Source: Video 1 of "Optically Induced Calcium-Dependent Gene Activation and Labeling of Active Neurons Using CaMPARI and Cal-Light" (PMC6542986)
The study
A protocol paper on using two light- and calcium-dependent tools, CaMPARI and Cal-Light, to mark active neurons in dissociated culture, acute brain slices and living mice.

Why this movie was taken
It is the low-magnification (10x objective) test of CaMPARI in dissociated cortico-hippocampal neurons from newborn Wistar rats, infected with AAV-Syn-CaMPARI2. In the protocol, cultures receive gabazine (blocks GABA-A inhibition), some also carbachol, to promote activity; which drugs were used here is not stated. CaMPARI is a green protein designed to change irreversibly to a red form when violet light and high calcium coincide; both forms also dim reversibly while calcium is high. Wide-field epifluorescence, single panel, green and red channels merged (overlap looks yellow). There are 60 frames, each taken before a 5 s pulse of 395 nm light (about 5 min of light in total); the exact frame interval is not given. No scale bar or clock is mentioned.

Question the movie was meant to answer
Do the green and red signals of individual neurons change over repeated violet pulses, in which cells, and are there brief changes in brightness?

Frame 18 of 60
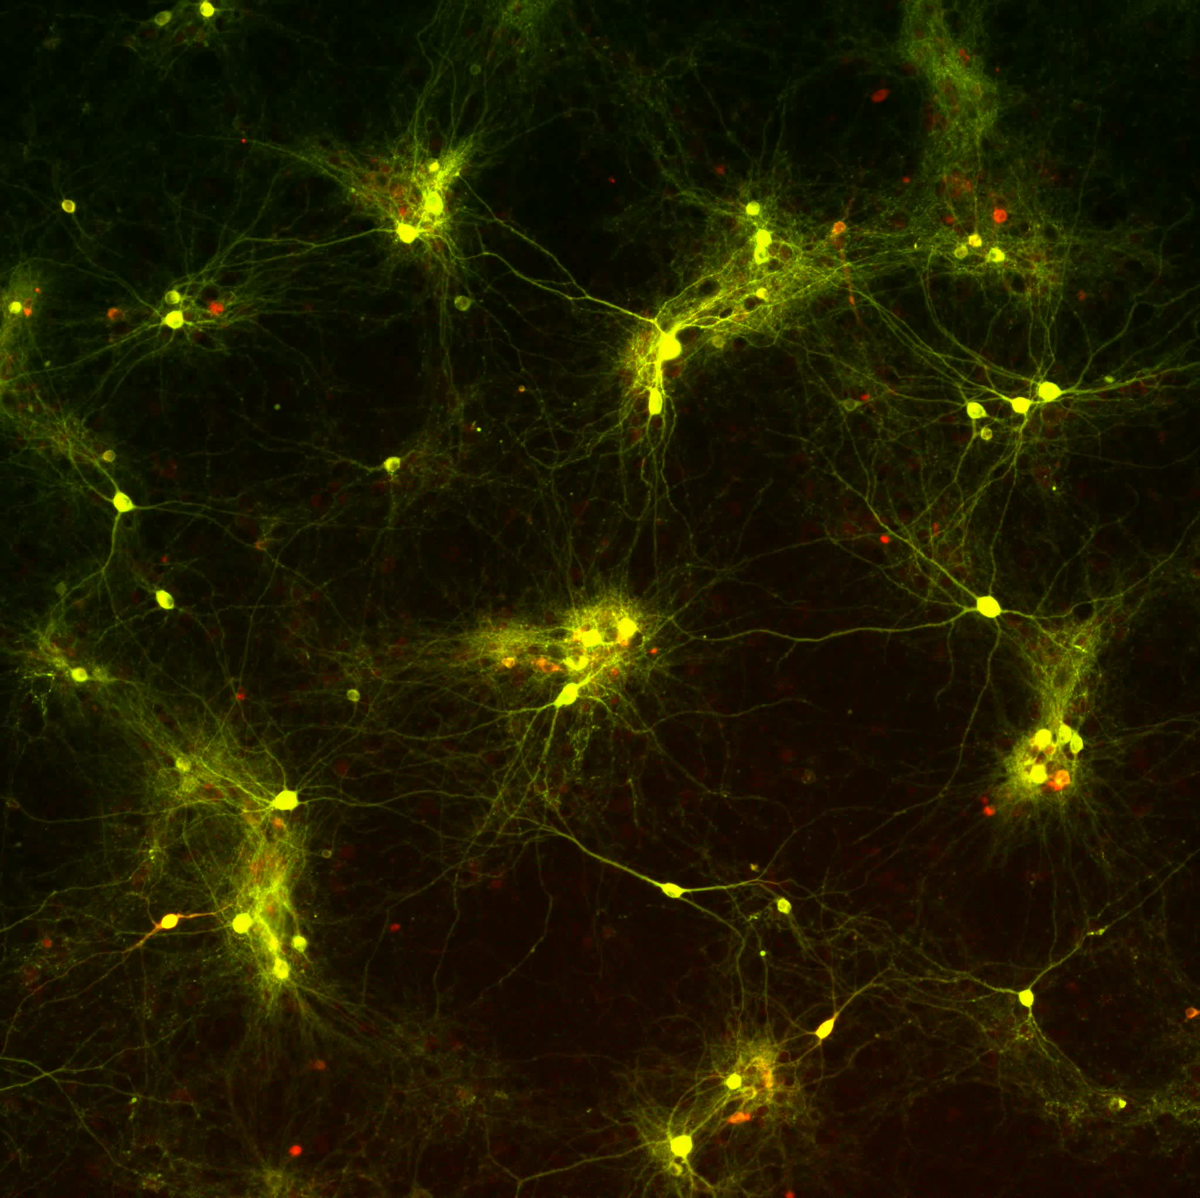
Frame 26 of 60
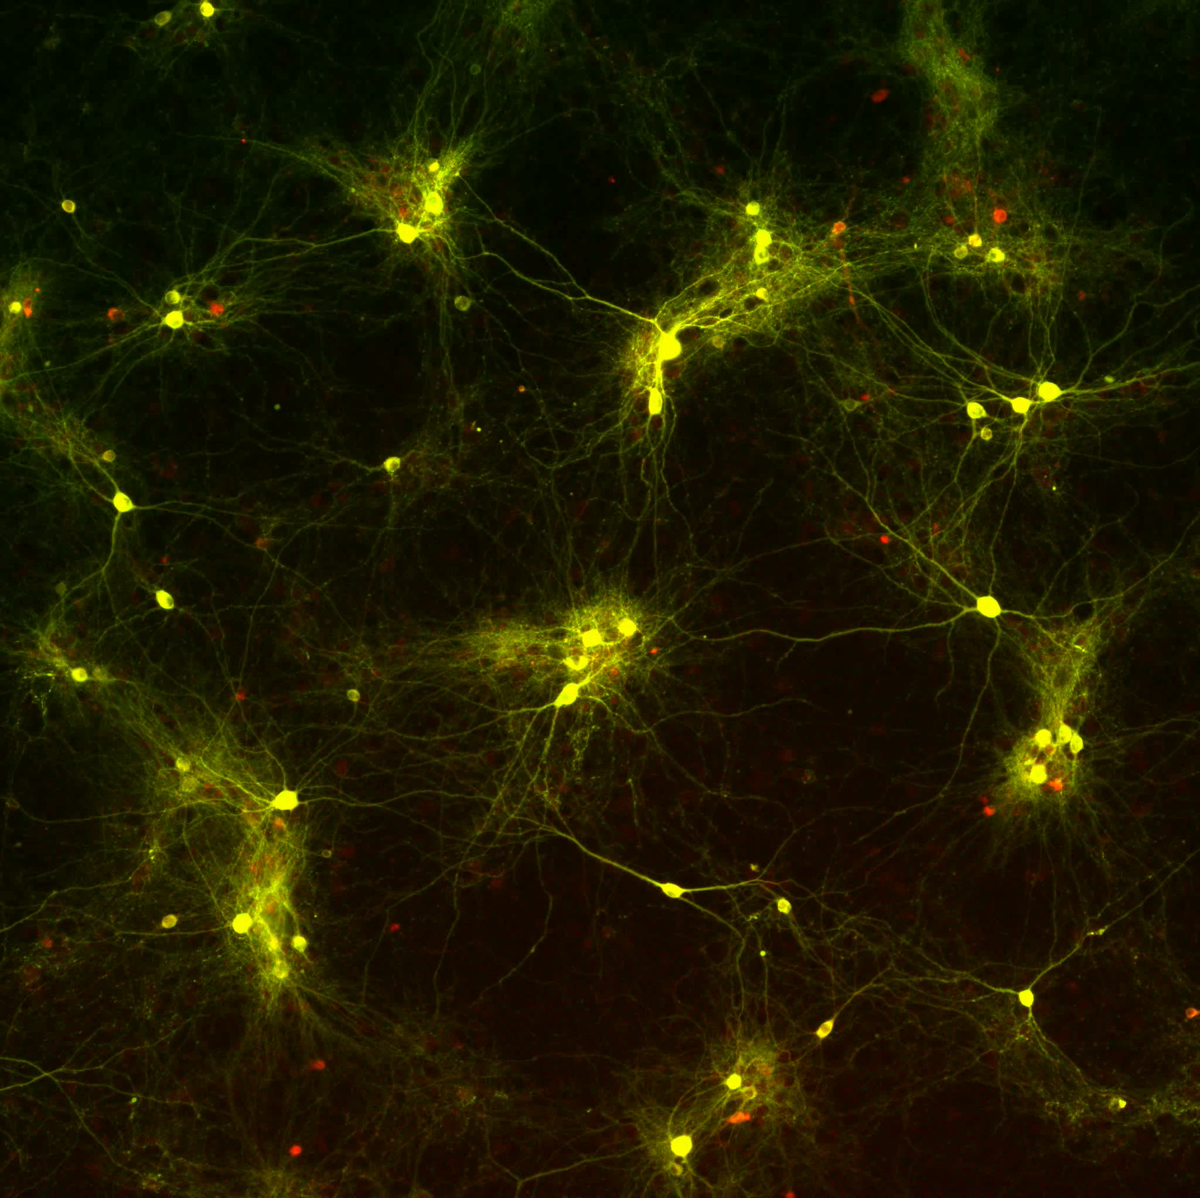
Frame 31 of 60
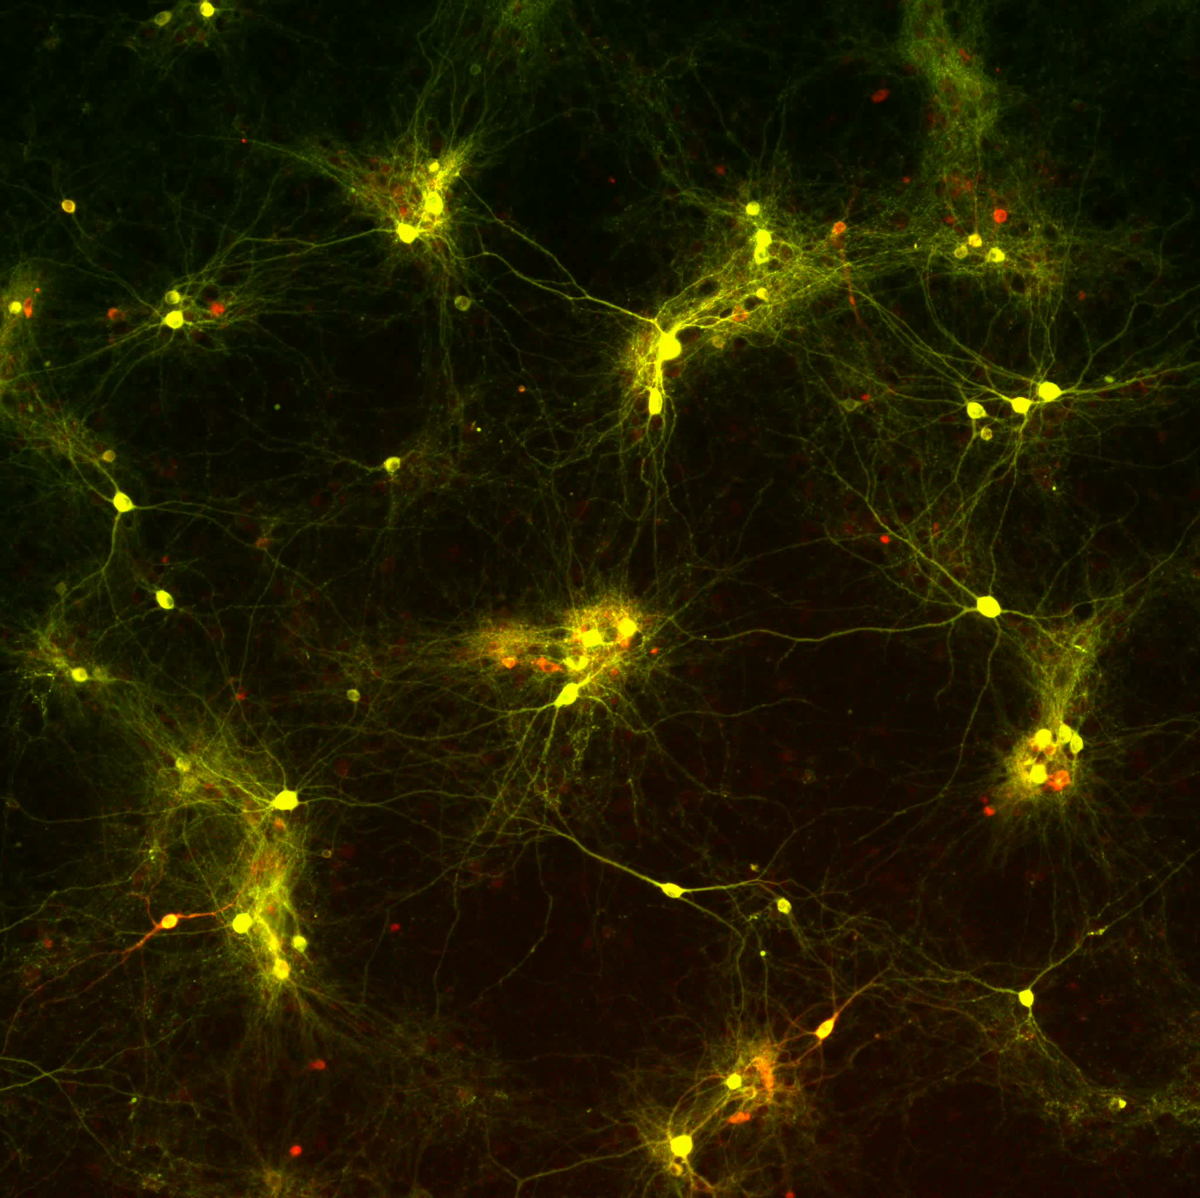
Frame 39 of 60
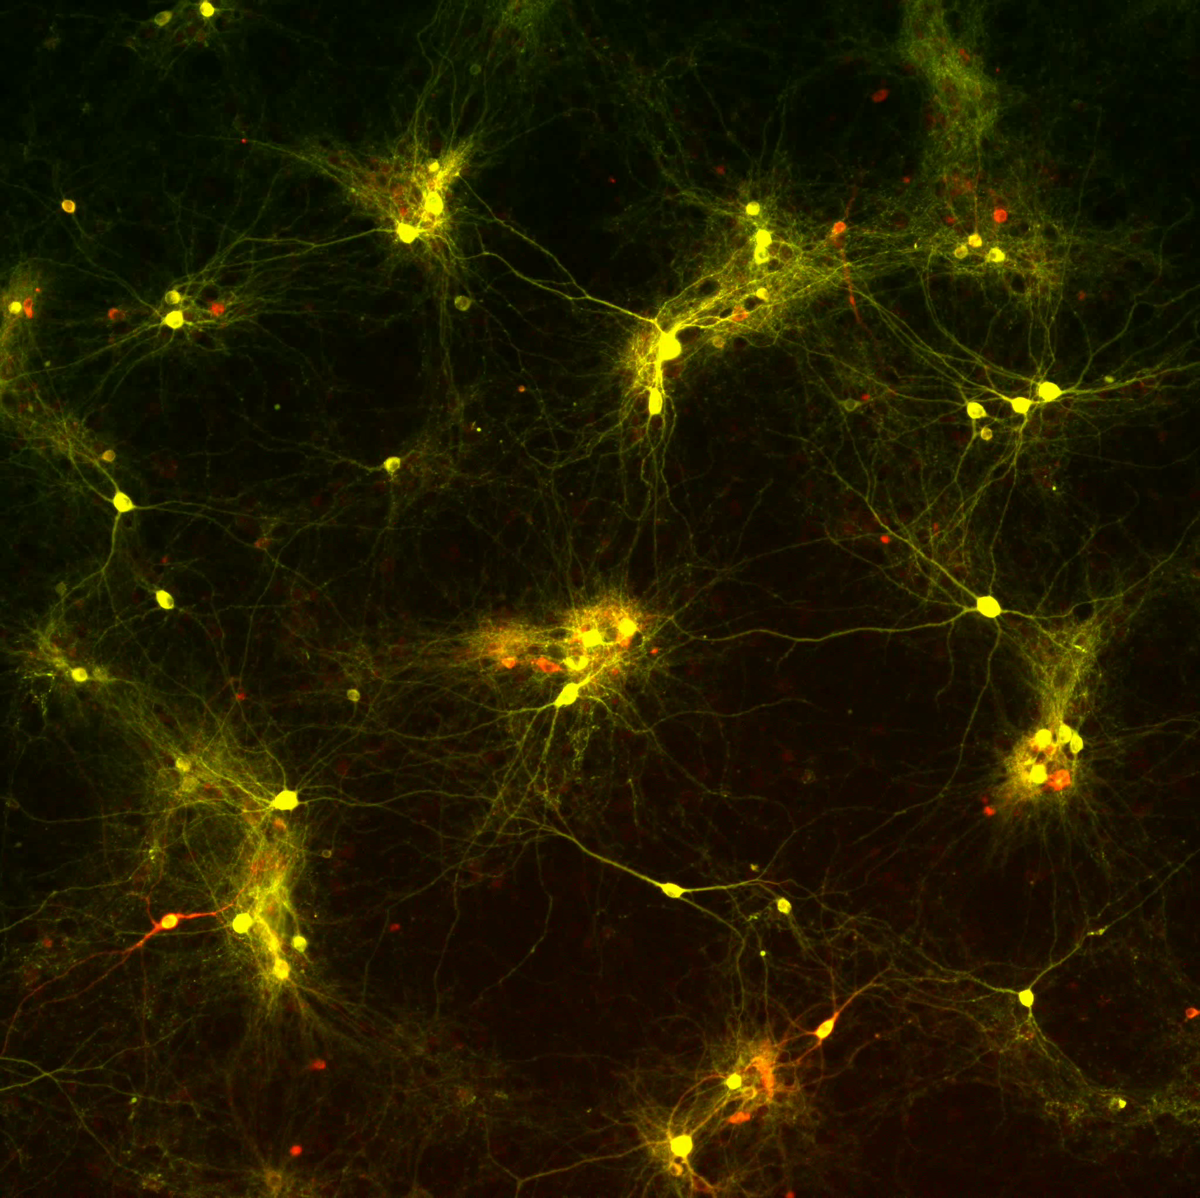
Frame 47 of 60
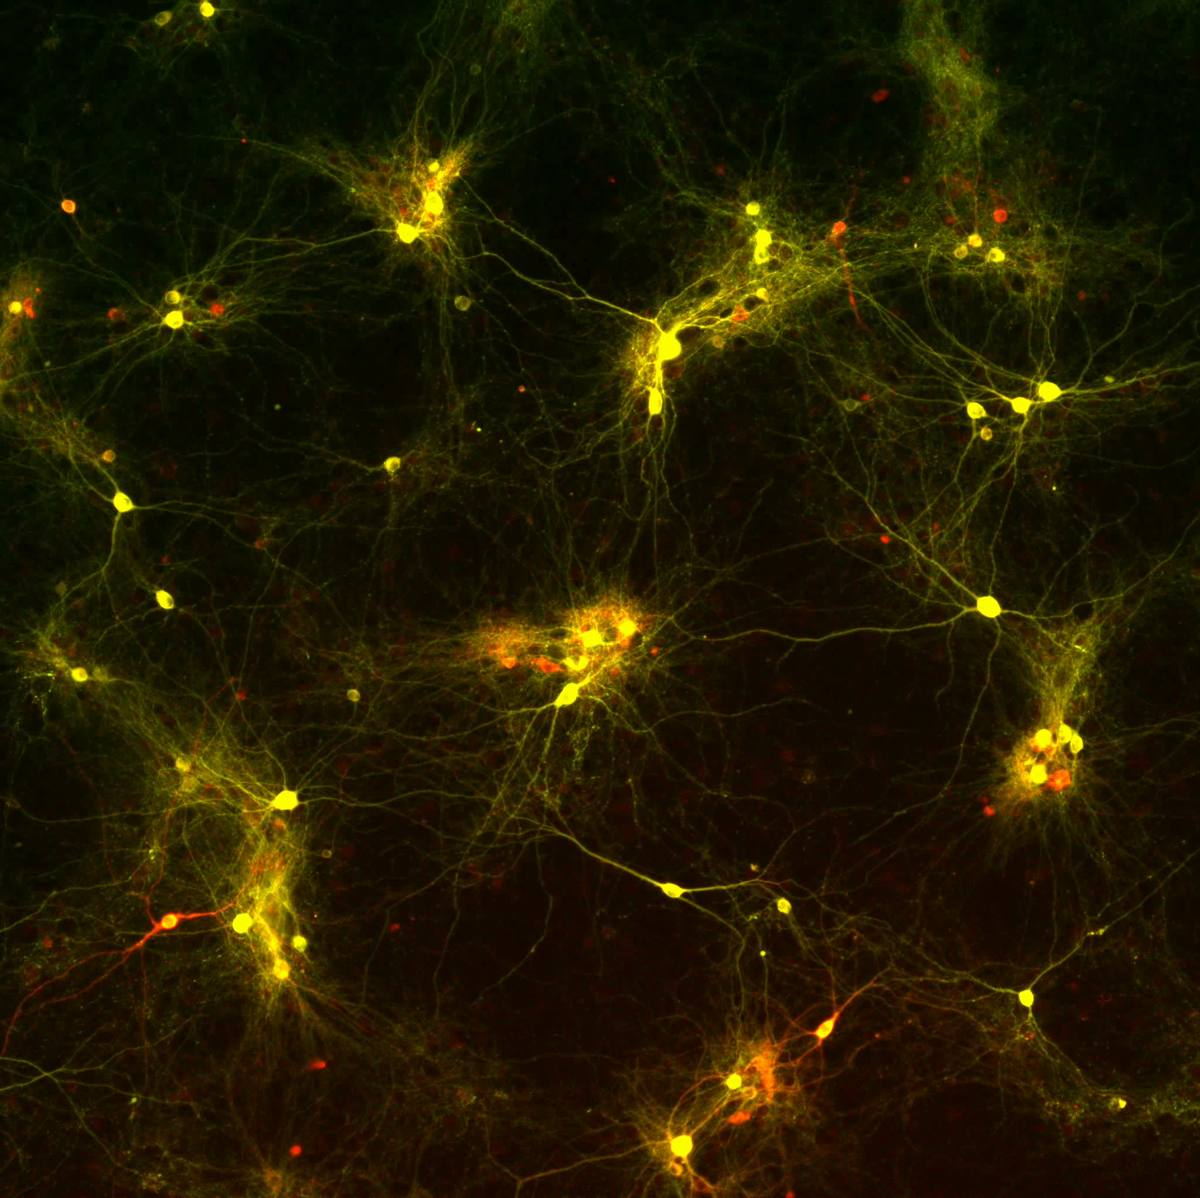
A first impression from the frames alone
Changing group membership may be a sampling effect: frames 36 and 42 look like the late phase of the same burst, not a different burst. The notes record strong dimming of the spindle-shaped cell at 14, 26, 29 and 57 and of the lower-left clump soma at 14, 26 and 57. At 36 and 42 the fast-recovering cells respond weakly, while the slow lower-left neuron and central and right-hand somata are still deeply dim. That is also the pattern of recovery images such as 58, when the lowest clump and spindle cell are mostly back but the lower-left neuron is not. One stereotyped burst, caught early at some frames and late at others, could therefore explain much of the apparent variation. It does not easily explain the upper-left soma at 42 unless that cell is also slow, or the solo lower-left episode at 52-53, which deepens rather than decays. This re-reading is inference.

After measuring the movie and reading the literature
Late snapshots may explain weak burst responses
In a movie taken one picture per light pulse, some neurons that looked weak in two of six bursts may just have been caught later in their recovery, but one delayed standard burst cannot explain all six.

CaMPARI dims while calcium is high, and this movie takes one picture before each violet pulse, so a burst is seen once or twice at an unknown phase. The test that would settle the question, continuous fast imaging, cannot be run, and one available test came out against the simple idea.

The observation holds. In 6 of 60 frames a group dims. At 14, 26, 29 and 57 the lowest clump and spindle neurites dim 15-21% in red; at 36 and 42 only 6-12%, while the slow lower-left soma stays at 52-58%. Clipping exaggerates this in somata, but unsaturated neurites show it. Central and right clumps are intermediate.

For the proposal that 36 and 42 are late snapshots: the faster a region recovers after another burst, the weaker it looks in these two. A pure delay beats uniform weakening in 13 of 13 comparisons, and 50 unsaturated peaks agree (rho -0.48, -0.56). Red gain in fast relative to slow neurites also stays near one, but gains are tiny, quiet-period noise is comparable, and three bright somata gain about nothing.

Against it: in the following frame, uniform weakening predicts better in 6 of 8 regions after 36 and 7 of 8 after 42. Green fits neither model. Recovery rates from burst 26 imply delays longer than a frame, which is impossible. Some control pairs also correlate with recovery rate. Recovery speeds up through the movie, so shorter bursts are a close rival. I put late sampling at 0.5 for 36 and 0.4 for 42.

The strong version, one template for all six bursts, fails. The upper-left soma dims 59% at 42 but 6% at 36, although fitted delays are nearly equal. Between 42 and 57 the order reverses: of 79 peaks, 11 are deeper in one and 22 in the other in green. The 52-53 episode of the lower-left neuron is separate. I withdraw the statement that upper-left cells joined only burst 42: their red also rose around 14 and 26-29, so earlier activity may have been partly missed. Cause, start site and burst duration are untested.

The paper mentions momentary dimming and gabazine bursts; Figure 4A shows this field only before and after. Changing cluster participation is known (PMC4154651), as are alternating start sites (PMC6554329). Video 2 recovers too fast to test it. What remains is a caution: weak dimming in such movies is not by itself evidence of weak participation.

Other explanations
(1) Shorter bursts, or fast cells stopping earlier, at 36 and 42: also predicts weak fast cells, and fits the faster recovery late in the movie. 57 is deep again in the lowest clump, which argues against simple progressive shortening. One image per pulse cannot separate this from delay. Probability 0.3 (36), 0.35 (42). 
(2) Uniformly weaker burst: loses on first-frame depth (13 of 13), wins on next-frame depth (6 and 7 of 8). Probability 0.15. 
(3) Complete failure of lowest clump and spindle cell at 36 or 42: they still dim 6-12% in red; excluded as total failure. Partial failure falls under (1) and (2). 
(4) A real difference in recruitment or order at 42, in addition: seen in the upper-left, left-edge and upper clump cells. Fitted delays at 36 and 42 are nearly equal, yet the upper-left soma dims 6% and 59%. Probability 0.75 that recruitment or timing among clusters truly differed; route and start site untested. 
(5) Display artefact: clipping exaggerates the late weakness of fast somata, but unsaturated neurites show it too; drift excluded.

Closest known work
Nearest: PMC4154651 (opened, passages): clustered cultures at high frame rate; bursts typically involve subsets of clusters and sequences can differ between bursts. Same: changing cluster participation. Differs: time-resolved, so no late-snapshot confound. 
PMC6554329 (opened, passages): alternating initiation zones trigger specific propagation patterns (electrode arrays). 
PMC6202339 (opened, passages): CaMPARI2 unbinds calcium faster than CaMPARI1, and conversion depends on timing between stimulus and light. 
PMC6542986: the source, opened. 
PMC7835516: abstract only, variable focal onset in burst suppression. 
A search for slow-frame burst variability found nothing specific. What is left as new: only a caution about judging participation from pulse-by-pulse CaMPARI frames.

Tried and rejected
Withdrawn from my first version: that upper-left and left-edge cells respond and redden only at 42. The upper-left soma gained red by 11% around 14, 12% around 26+29 and 13% at 42, but 1.7% and -0.9% at 36 and 57. Of two left-edge peaks, one gains mostly at 42 (28.5% v 0.2-7.5%), the other does not (4.5% v 7.2% at 14). Some of their earlier activity may thus have been missed between frames. 
Also rejected: the claim that smaller residuals after 36 and 42 support delay; uniform scaling predicts them better. Raw late red soma traces (clipping). Polynomial baseline (false dips). Green depth across distant events (run-down: lowest clump 18% at 14, 6% at 57). Within-region regression (noise). Per-soma implied delays (scatter). Red-gain ratio at 57 (0.70 [0.22-1.70]).

